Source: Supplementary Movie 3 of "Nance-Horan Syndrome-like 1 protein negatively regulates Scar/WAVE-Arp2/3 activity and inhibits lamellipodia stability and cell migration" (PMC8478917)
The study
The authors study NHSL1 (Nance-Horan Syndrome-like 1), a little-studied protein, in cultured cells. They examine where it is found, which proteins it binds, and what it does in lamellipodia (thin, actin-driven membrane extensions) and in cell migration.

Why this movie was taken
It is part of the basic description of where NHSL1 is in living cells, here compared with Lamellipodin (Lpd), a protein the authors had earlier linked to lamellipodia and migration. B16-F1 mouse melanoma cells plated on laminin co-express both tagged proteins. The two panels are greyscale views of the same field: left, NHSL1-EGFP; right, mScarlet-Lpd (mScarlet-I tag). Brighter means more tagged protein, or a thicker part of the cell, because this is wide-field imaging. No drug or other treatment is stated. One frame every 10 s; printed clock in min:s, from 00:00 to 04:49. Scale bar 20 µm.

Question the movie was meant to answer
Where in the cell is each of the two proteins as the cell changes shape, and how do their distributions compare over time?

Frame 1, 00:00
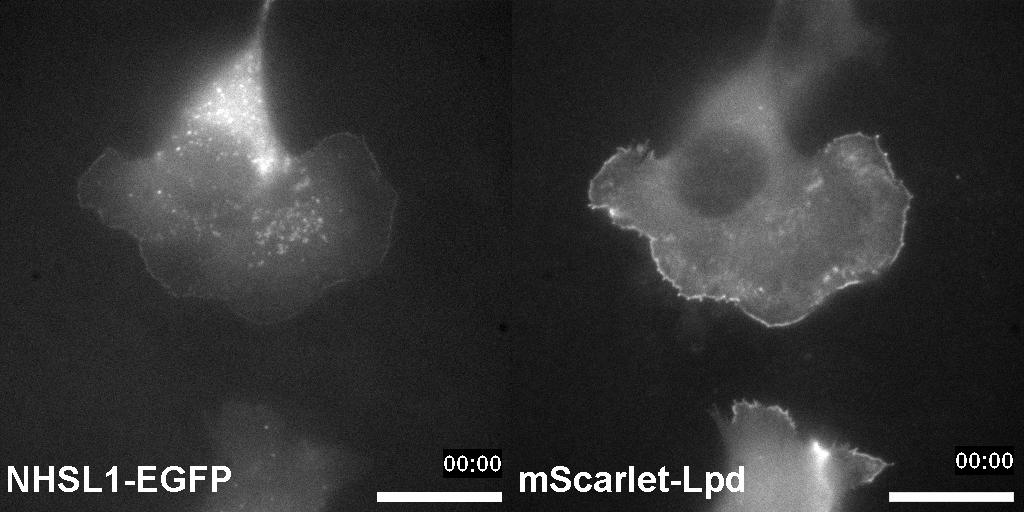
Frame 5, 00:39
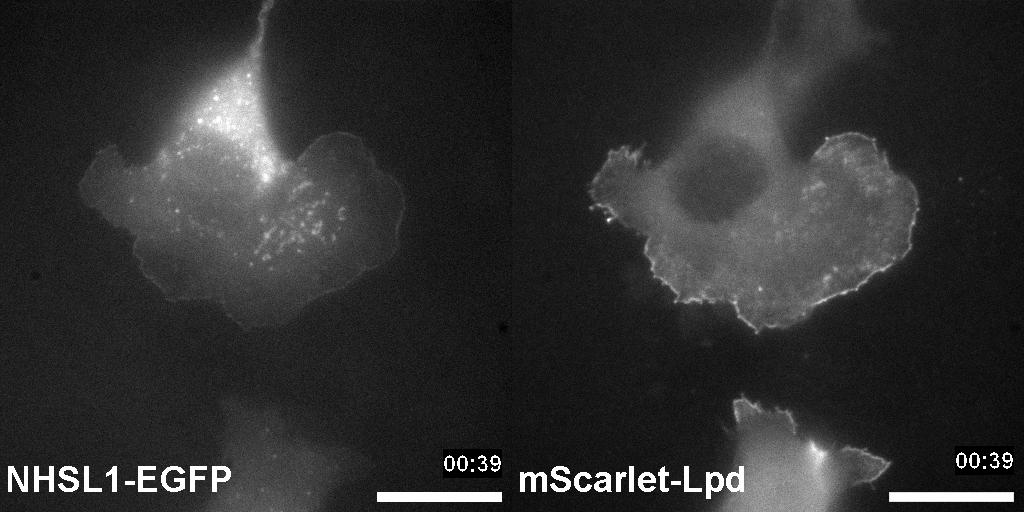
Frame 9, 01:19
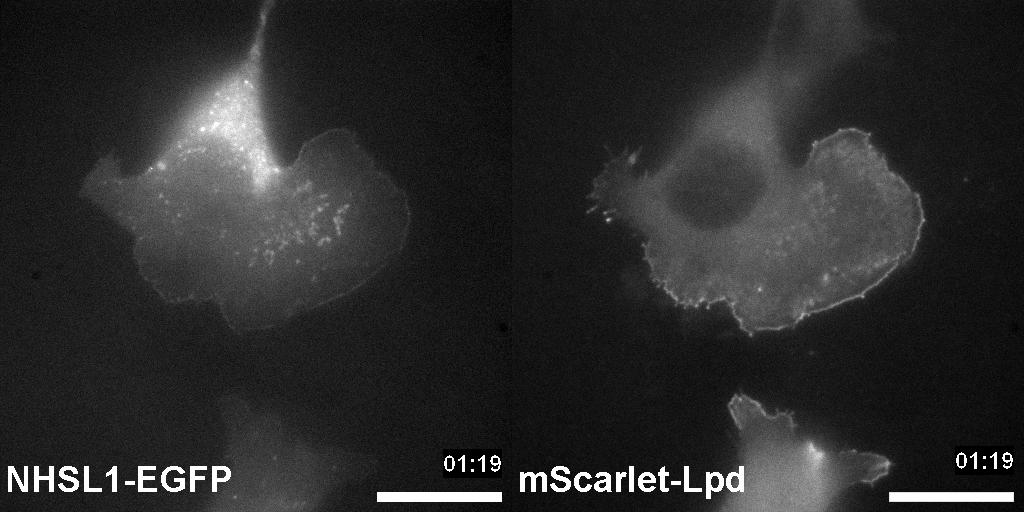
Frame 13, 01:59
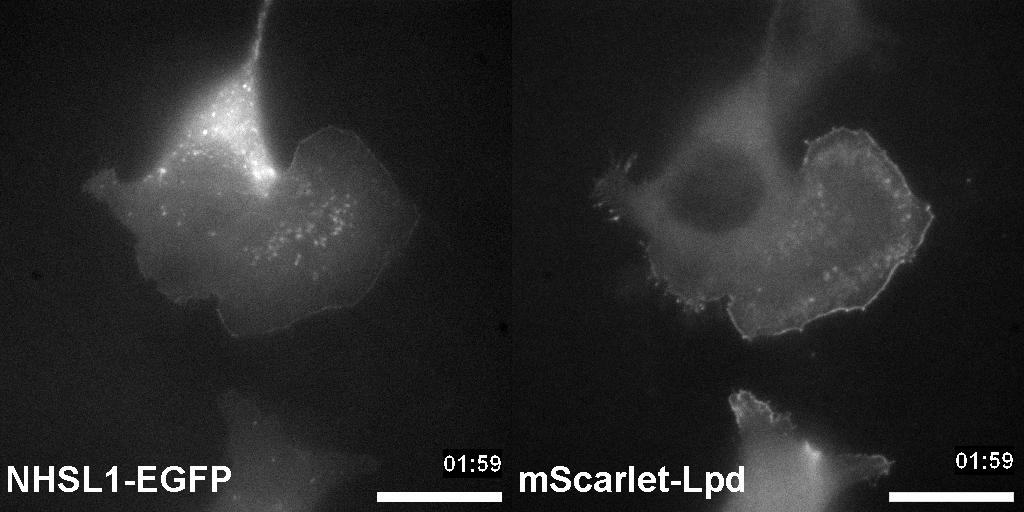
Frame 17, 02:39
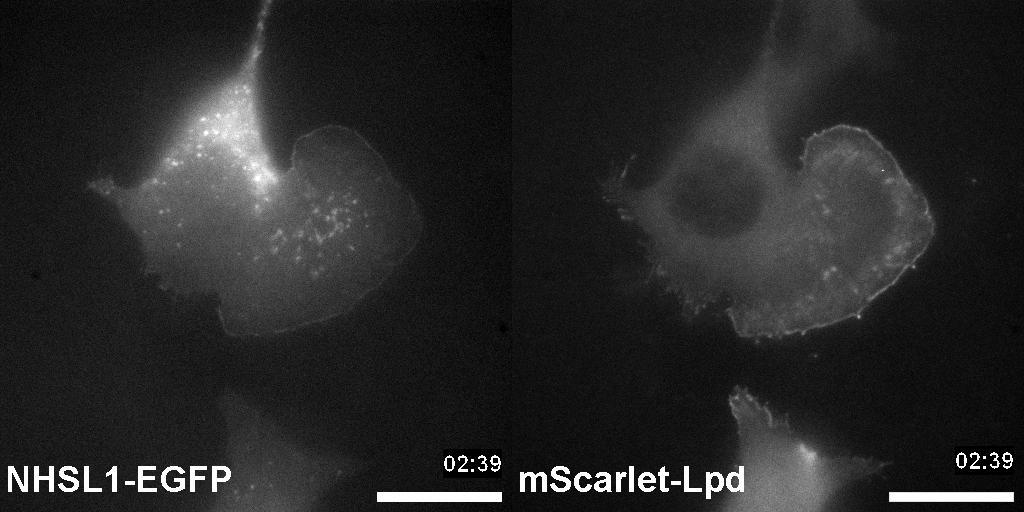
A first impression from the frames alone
NHSL1 puncta move as a group toward the lobe that wins. Frames: the main cluster of NHSL1 puncta lies between nucleus and right lobe at 00:00 and is about 6-7 µm farther into that lobe by 04:49, while neighbouring puncta still rearrange among themselves. Notes 1 and 2 already record outward spread while the left lobe is losing its edge proteins. Inference: a vesicle-like NHSL1 pool may be carried toward the dominant front, perhaps on microtubules or with forward cytoplasmic flow, and could supply or be fed by that front. Passive carriage with the advancing cell centre is the main alternative.

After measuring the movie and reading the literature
NHSL1 spots are replaced, not carried, forward
In 8 of 8 filmed cells the cloud of NHSL1 spots behind a crawling cell's front advanced, while the front spots themselves stayed nearly still or slipped slightly backward and new spots appeared farther ahead.

What could not be tested comes first: there is no actin, adhesion, clathrin or endosome marker, no nocodazole, no imaging faster than 5-10 s and no retracting-lobe control. What the puncta are, and why new ones appear, stays open.

The first reader saw the NHSL1 cluster end up 6-7 µm farther into the right lobe and suggested a vesicle-like pool carried to the winning front. The displacement is real: in a fixed box the centroid shifts 6.35 µm right, the nucleus 1.3 µm right (and 3.5 µm down) and the lobe edge 4.7 µm.

Carriage is not what happens. Frame-to-frame matching gives a summed cluster displacement of -0.78 µm, although the same method recovers an added 3 px shift and sees the cell's rear move forward 1.3-3.0 µm. About 70 tracks average -0.15 to -0.17 µm/min. Kymographs show near-vertical or back-sloping streaks, with later ones starting farther forward. All 31 late tracks ahead of the starting front were born there, against 5 of 31 under simulated carriage.

The same mismatch, near-still puncta inside an advancing field, holds in 8 of 8 cells from 6 movies: in the seven others front puncta move -0.79 to +0.07 µm/min while the front advances 0.75-4.0 µm/min. The support is uneven. The staircase is clear in 6 of 8 kymographs and weak in S2 and fragment 1. The born-ahead test discriminates in 6 of 8; in the two fast S6 cells its control failed, and I rely there on kymographs and velocities, since simulated carriage at 3.2-4 µm/min is recovered as 2.9-4.0.

Against my reading: an earlier, edge-relative pass gave slightly forward velocities in S2 and S7; 8 tracks crossed the line; S7 newborns do not clearly brighten gradually; and puncta nearer the body are swept forward. I therefore claim replacement at the front, not a full assembly-disassembly cycle. Fast hops between frames followed by docking remain possible (about 0.3), as do focus effects. Coupling to actin flow is inference.

The paper reports 'vesicular structures'. Supplementary Fig. 1e, this very cell, and Figs 1, 3 and 4 are stills; the review file discusses vesicles without dynamics. The passages I read in later NHS-family papers do not describe it. Advance by turnover is a familiar behaviour of lamellar structures; the addition is that NHSL1 puncta show it. Verdict: displacement confirmed; group transport toward the dominant lobe not supported.

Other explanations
1) Carriage with nucleus/body: 1.3 µm against 6.35 µm, and front puncta do not go forward; about 0.03 for the front advance. Bodyward puncta are carried. 
2) Slow group transport or forward flow: predicts about +1.5 µm/min; measured -0.2 to -0.4. Simulated carriage at 1.5-4 µm/min is recovered as 1.5-4.0 without dropout and 1.5-3.4 with it. About 0.03. 
3) Fast microtubule hops between frames, then docking: not excluded at 10 s; S2 at 5 s shows the same velocities but few births. About 0.3 as the source of births. 
4) Focus or thickness change revealing existing puncta: could make births gradual; about 0.1. 
5) Bleaching: lowers detection but cannot place new puncta ahead. 
6) Moving-window bias: avoided in the main movie by a fixed box and by lab-frame births. 
7) Aggregates of the expressed tags: not excluded.

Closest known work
Nearest opened: PMC8478917 itself (keyword; figures): same puncta, position only. What is left as new: how they behave in time. 
PMC10272187 (keyword): NHSL1 in the WAVE Shell Complex, FRAP at the edge; no puncta dynamics in passages. 
PMC11871229 (keyword): Nhsl1b at protrusion tips in zebrafish; none in passages. 
PMC13578402 (keyword): NHS; no match for vesic, punct, endos, clathrin, condens. 
PMC3801443 (keyword): Lpd at clathrin-coated pits before scission; possible identity only, not NHSL1. 
Abstract only: PMC12227070 (Rab25 vesicles at the leading edge), PMC8963884 (polarised trafficking, 20 min delay), PMC2731173 and PMC5511353 (clathrin plaques). 
Established knowledge, no paper opened: adhesions and lamellar myosin II arrays advance by assembly ahead while units stay or slip rearward.

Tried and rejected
Rejected readings: group carriage, nuclear carriage, drift, bleaching, moving-window bias. 
Measurements against or awkward for my reading: 
- First pass, edge-relative window: forward track velocities in S2 (+0.28±0.11 µm/min) and S7 (+0.10±0.05); S6 also positive (+0.38, +0.57) but at a wrong scale (0.039 instead of 0.16 µm/px). In that pass S1 NHSL1-EGFP deaths were not behind the centroid (-0.02 µm). Its births/deaths are window-biased and not used. 
- Lab-frame test: 8 tracks did cross the line (5/218, 2/104, 1/99); the S6 carriage control failed to discriminate; S7 newborn brightness nearly flat. 
- S2 and S5 fragment 1 staircases are weak. Kymograph lines were placed by hand, one per cell. 
NHSL1/Lpd overlap: DoG correlation about 0.5 falling to 0.28, bleed-through uncontrolled, no claim. Left-lobe puncta: 19 tracks move right about 0.3 µm/min with the body, too few for lobe competition. 'Lobe that wins' is 1 event in 1 cell; lead or lag against protrusion was not tested.

